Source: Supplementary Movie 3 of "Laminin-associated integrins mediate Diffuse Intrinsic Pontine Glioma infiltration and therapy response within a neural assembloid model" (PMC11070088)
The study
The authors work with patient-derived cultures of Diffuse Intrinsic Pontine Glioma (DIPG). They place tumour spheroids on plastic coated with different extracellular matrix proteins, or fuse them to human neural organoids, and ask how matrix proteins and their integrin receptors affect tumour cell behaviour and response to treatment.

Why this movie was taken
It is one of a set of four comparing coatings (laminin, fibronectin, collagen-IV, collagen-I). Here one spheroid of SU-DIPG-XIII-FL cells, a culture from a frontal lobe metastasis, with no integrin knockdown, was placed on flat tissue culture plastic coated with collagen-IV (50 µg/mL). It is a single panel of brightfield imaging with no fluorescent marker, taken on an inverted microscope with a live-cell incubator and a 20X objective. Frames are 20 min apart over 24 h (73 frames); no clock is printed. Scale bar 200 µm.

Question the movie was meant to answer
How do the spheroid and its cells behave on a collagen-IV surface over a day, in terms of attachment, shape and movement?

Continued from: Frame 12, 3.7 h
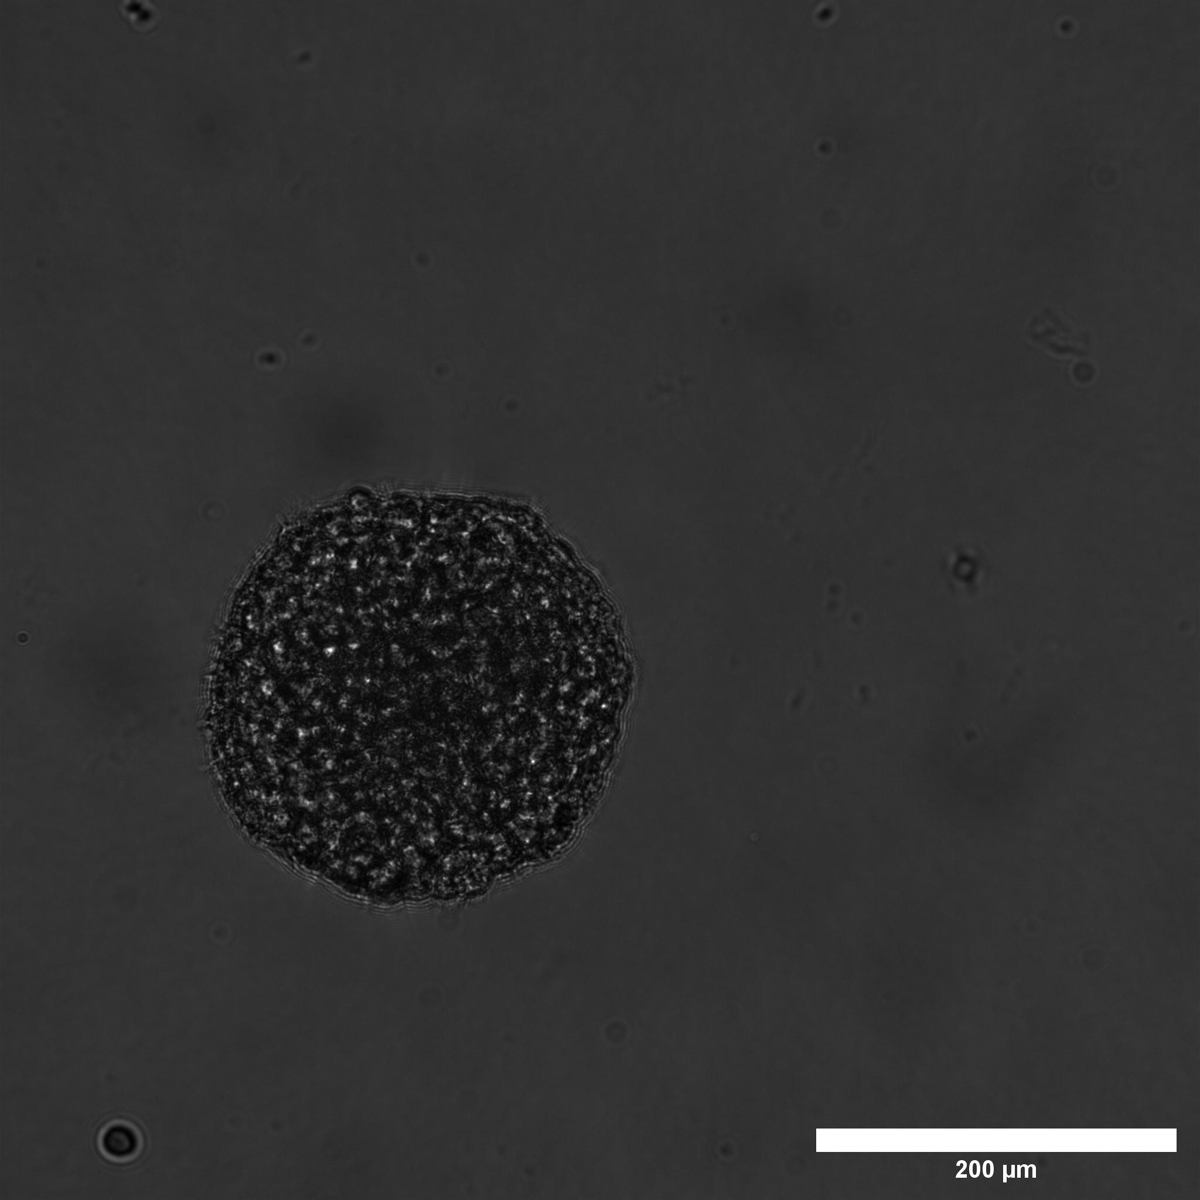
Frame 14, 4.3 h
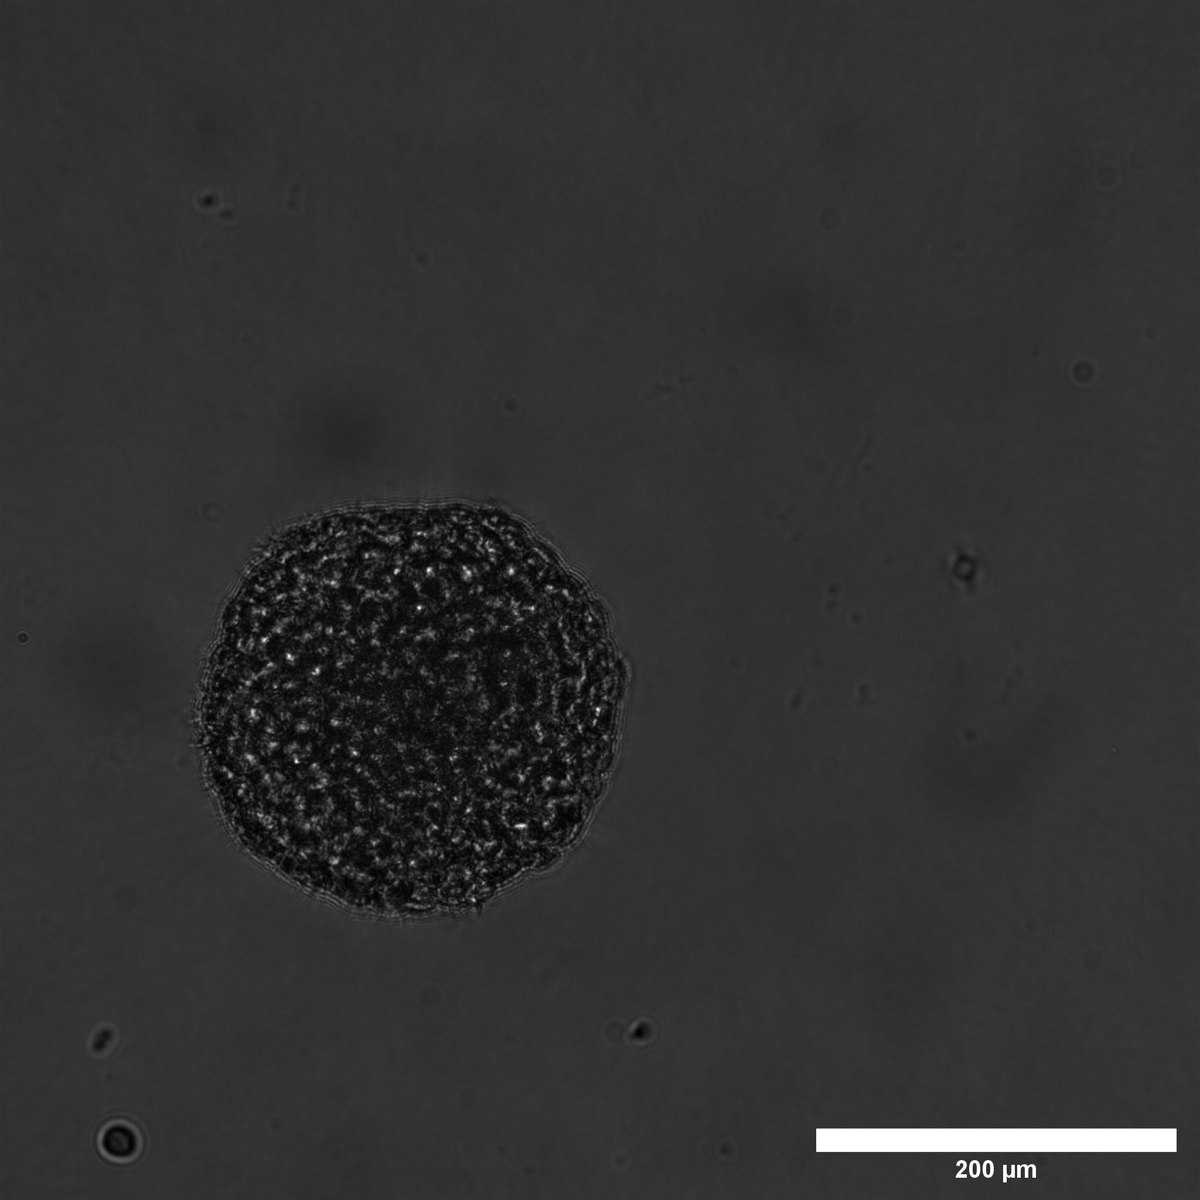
The spheroid is still sliding over the collagen-IV without being held by it. It moved about 7 µm as one body, roughly 2 µm and then 5 µm per step. The rim bulge facing open plastic and the corner of the flattened facet both shifted by a few degrees in the same sense, so slow whole-body turning probably continues. A loose pair of bodies also sped up in the second step, but travelled in a largely opposite direction, while a round body on the plastic stayed put. Uneven flow remains more likely than traction, and the still body may simply be stuck.

The rim bump noted at 3.7 h flattened by 4.0 h and was gone by 4.3 h, leaving a smooth edge. A bleb being retracted by cortical actomyosin would fit, as would a surface cell rolling out of profile or settling back into the ball. No cell was seen leaving.

At about 236 µm across, with no leading edge, the ball shows cohesion still outweighing any collagen-IV adhesion after four hours.

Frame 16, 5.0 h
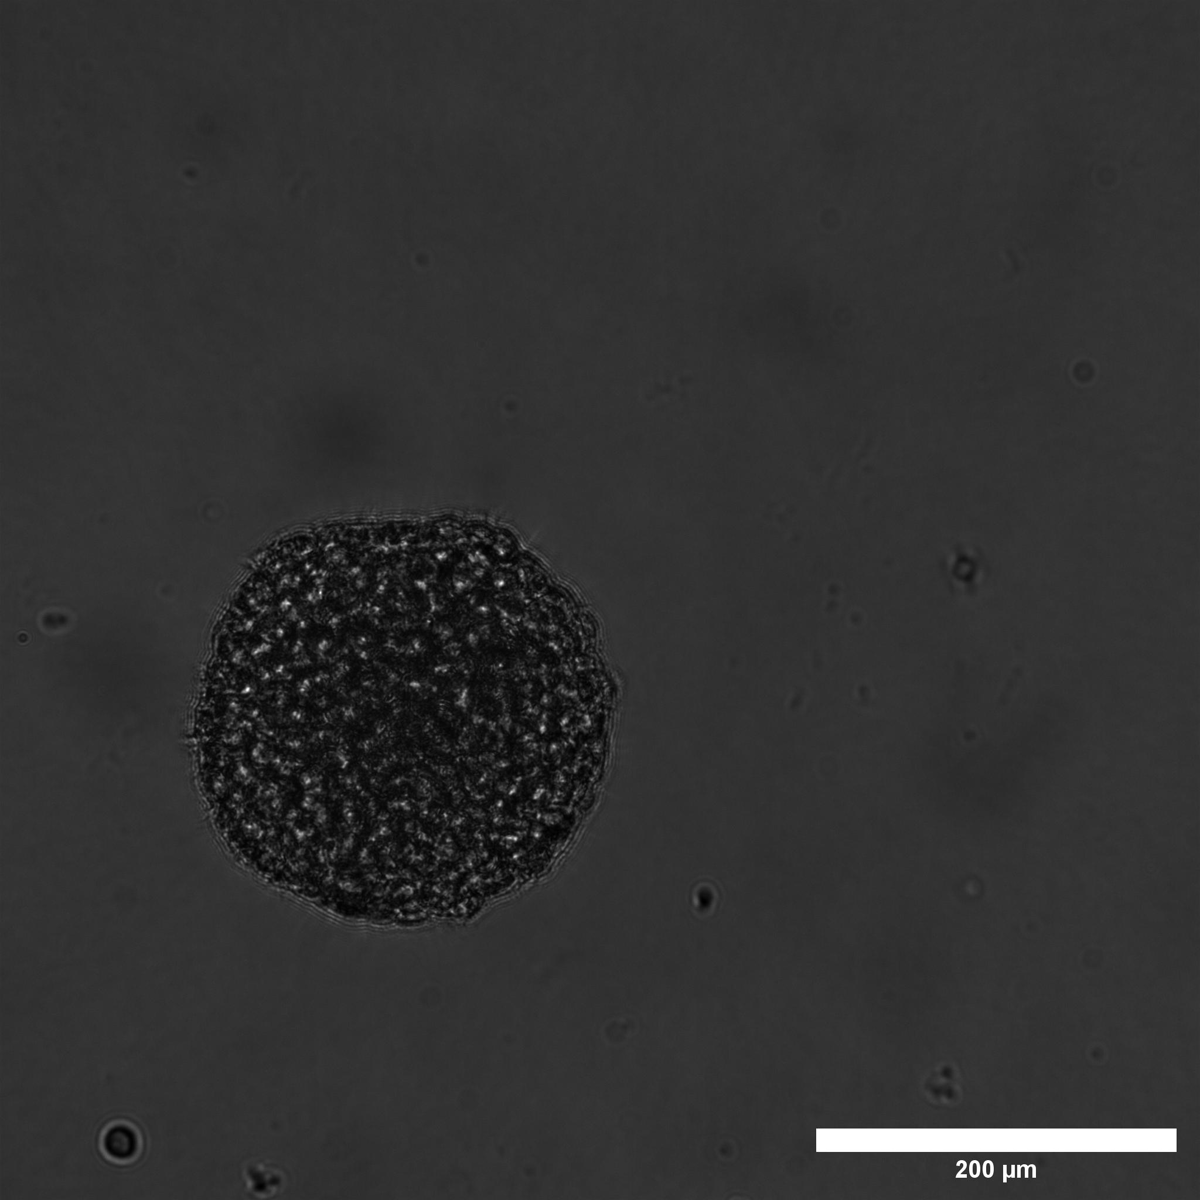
The spheroid still has no lasting grip on collagen-IV. It slid about 8 µm as one body, roughly 2 then 5 µm per step, continuing its earlier direction, while the round body stayed put. A loose body travelled some 80 µm almost opposite to it. Flow or gravity-driven creep still fits better than traction, since no leading edge or protrusion appears.

Turning in the plane of the surface is no longer clear: the rim bulge facing open plastic and a notch on the lower rim keep nearly the same bearings. The flattened facet, however, has become straighter, with a bumpier corner and a new band of texture just inside it. A slight tilt could reveal this, or surface cells may be rearranging under cortical tension; a focus shift could contribute to the texture change.

Cohesion persists, with the ball about 230–237 µm across. Small clumps now lie farther away, but none was seen leaving it.

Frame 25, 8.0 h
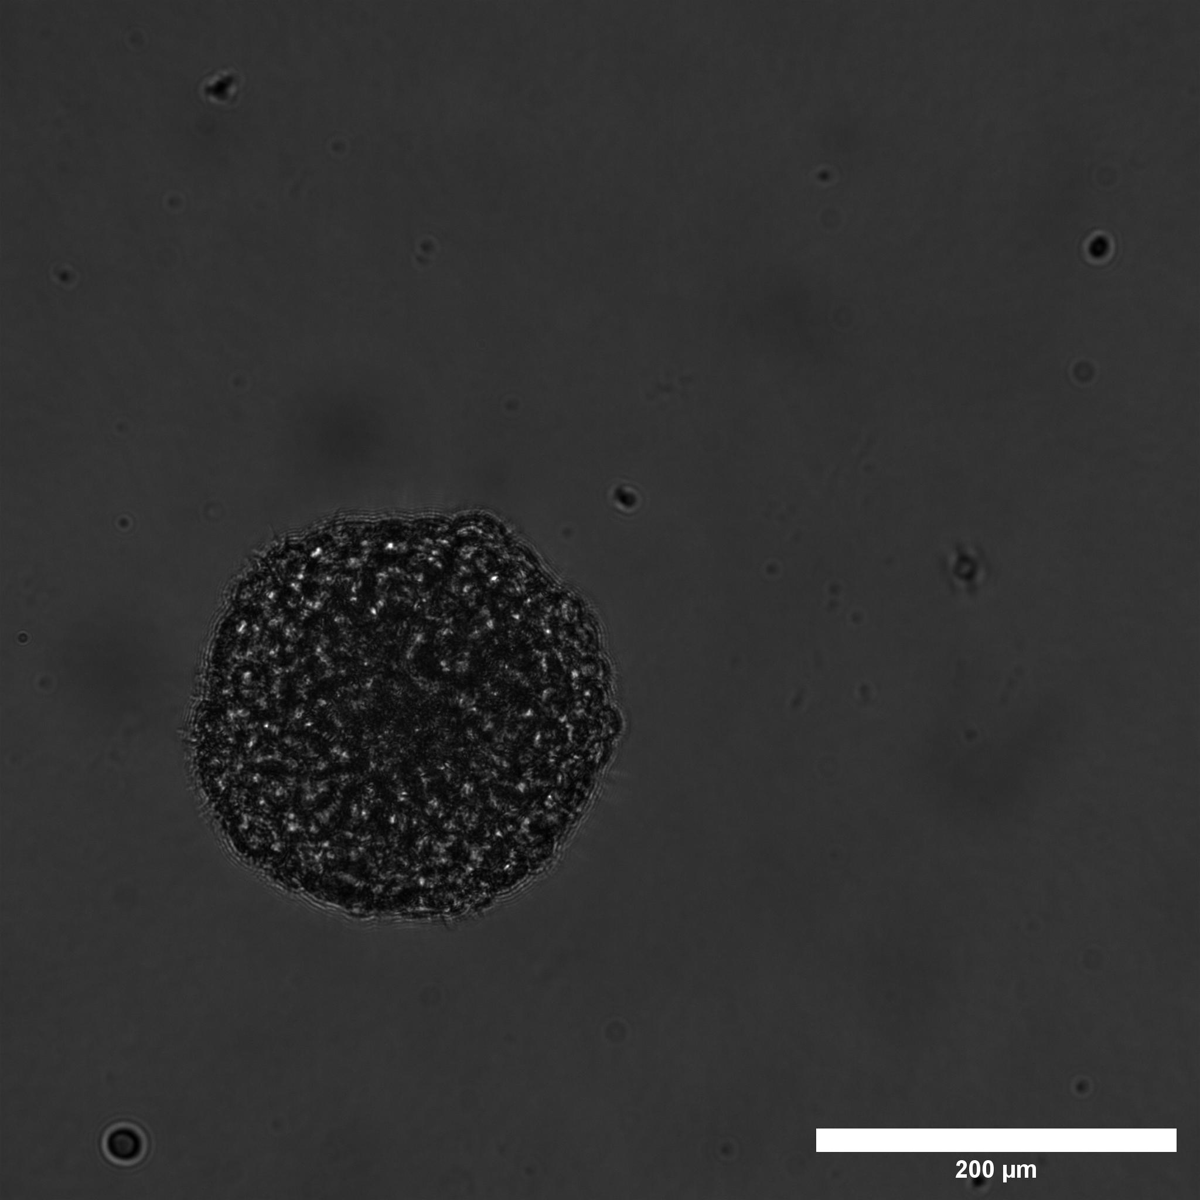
The spheroid has stopped drifting and now appears to be held on the collagen-IV. After sliding about 8 µm in the 40 minutes before 5.0 h, it ends only about 2 µm from where it was three hours earlier, with excursions of just a few micrometres. Loose clumps kept travelling up to hundreds of micrometres, so the medium had not become still. Integrin-based attachment underneath is a reasonable guess, but nonspecific sticking or a snag would look the same: two small loose bodies also stayed put on the plastic.

Holding has not led to spreading. The ball remains about 235 µm across, with no leading edge or escaping cells, so cohesion and cortical tension still dominate.

Surface cells probably rearranged. The bulge facing open plastic shifted about 19 µm along the rim and became more knob-like, while the corner of the flattened facet stayed nearly in place and sharpened. Simple whole-body turning would have moved both; a slight tilt remains possible.

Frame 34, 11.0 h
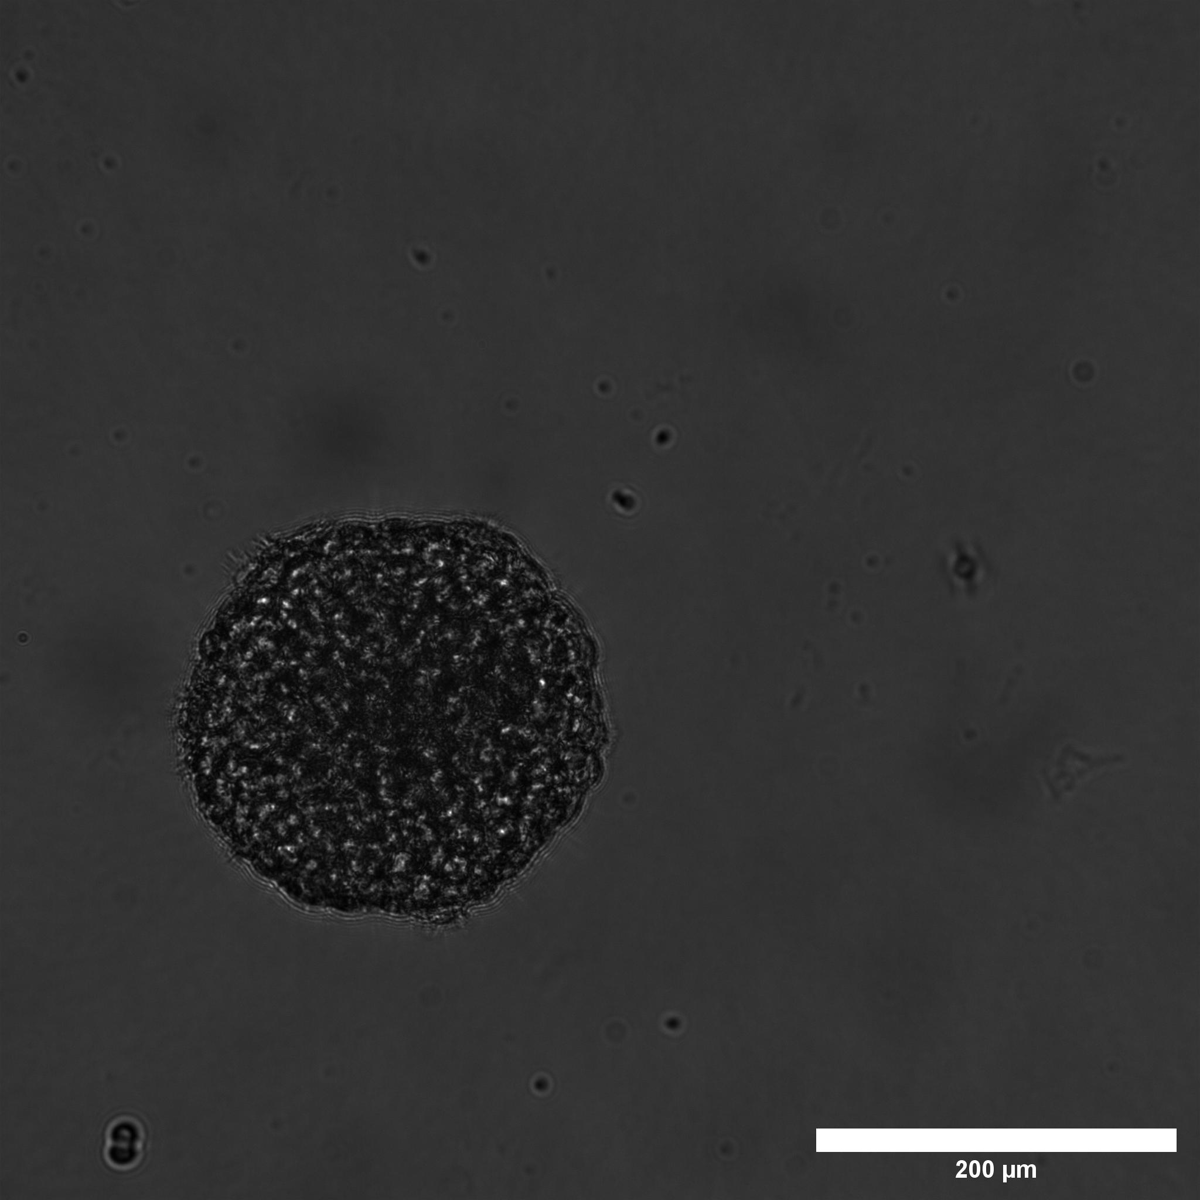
The spheroid is still held only loosely on the collagen-IV: it crept about 5 µm in one direction over three hours. This slow, steady movement fits a yielding attachment or creep under flow; collective traction remains possible but lacks a visible leading edge. The ball stays about 240 by 228 µm with no outgrowth. Its knob toward open plastic sank nearly flush and the facet corner smoothed, as cortical tension and cell rearrangement would produce, though a slight tilt could contribute.

A thin, angular body with a tapering process came in from outside the field and shifted about 65 µm in 20 minutes, so it did not come from this spheroid. That is close to 200 µm/h, whereas U87MG glioma lines were measured at about 9–14 µm/h on polysaccharide coatings (PMC11594609). The medium therefore probably carried it, and its flat outline does not show that cells can spread here.

The stationary round body, about 18 µm across, distorted at 10.3 h and had pinched into two smaller lobes by 10.7 h. A living cell starting cytokinesis is the likeliest reading. By 11.0 h the lobes were still joined and the groove looked shallower.

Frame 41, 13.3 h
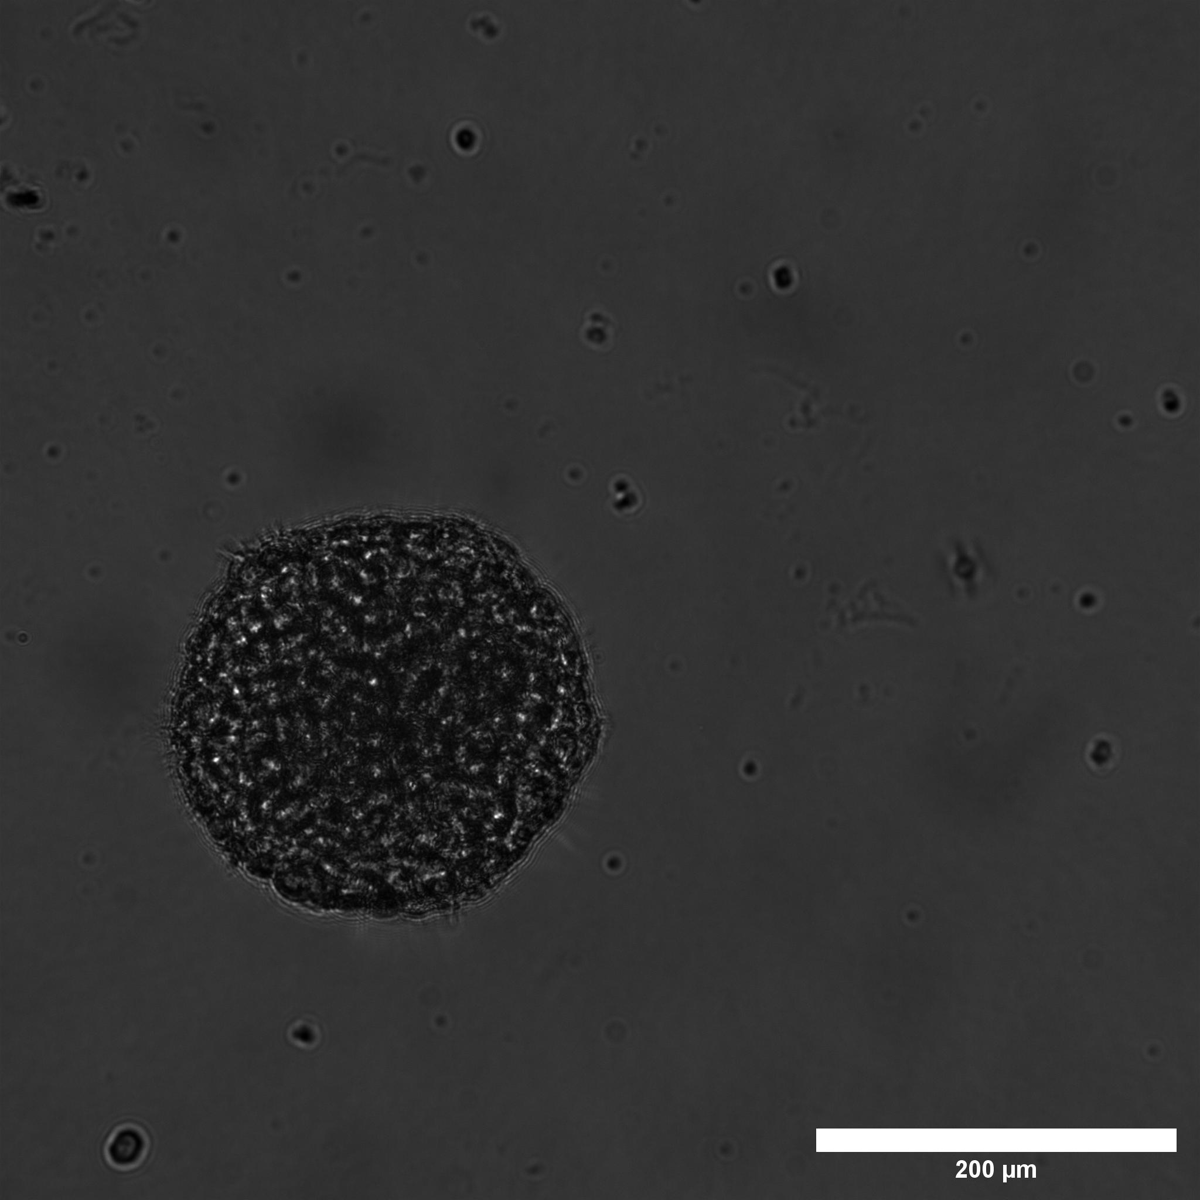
The spheroid still does not spread on collagen-IV, and the flat bodies passing it give no evidence that single cells can crawl here. The thin, angular body noted at 11.0 h travelled roughly 150 µm toward the spheroid's side of the field without reaching it, keeping its triangular outline and tail while turning slightly. Its movement along one axis rose and fell with that of two round bodies nearby: all three moved slowly up to 12.7 h, then jumped 35–70 µm the same way by 13.0 h. Circulating medium explains that shared timing better than traction. A second flat body entered at about 11.3 h on a different course, which uneven flow also allows. Loose bodies in the field roughly tripled over the interval, none seen leaving this ball.

The spheroid itself crept only about 6 µm, remaining about 240 by 226 µm, while its lower rim bump flattened and a nearby notch deepened, consistent with surface cells rearranging. Fine spikes several micrometres long stand on its upper rim at 11.0 h and again at 13.3 h. They may be short protrusions or stuck fibrils, and they did not lengthen into outgrowth.

The two-lobed body was single again by 11.3 h and regained nearly its former width, about 17 µm. Two daughters seen end-on should look narrower, so a furrow that regressed, a failed cytokinesis, fits best.

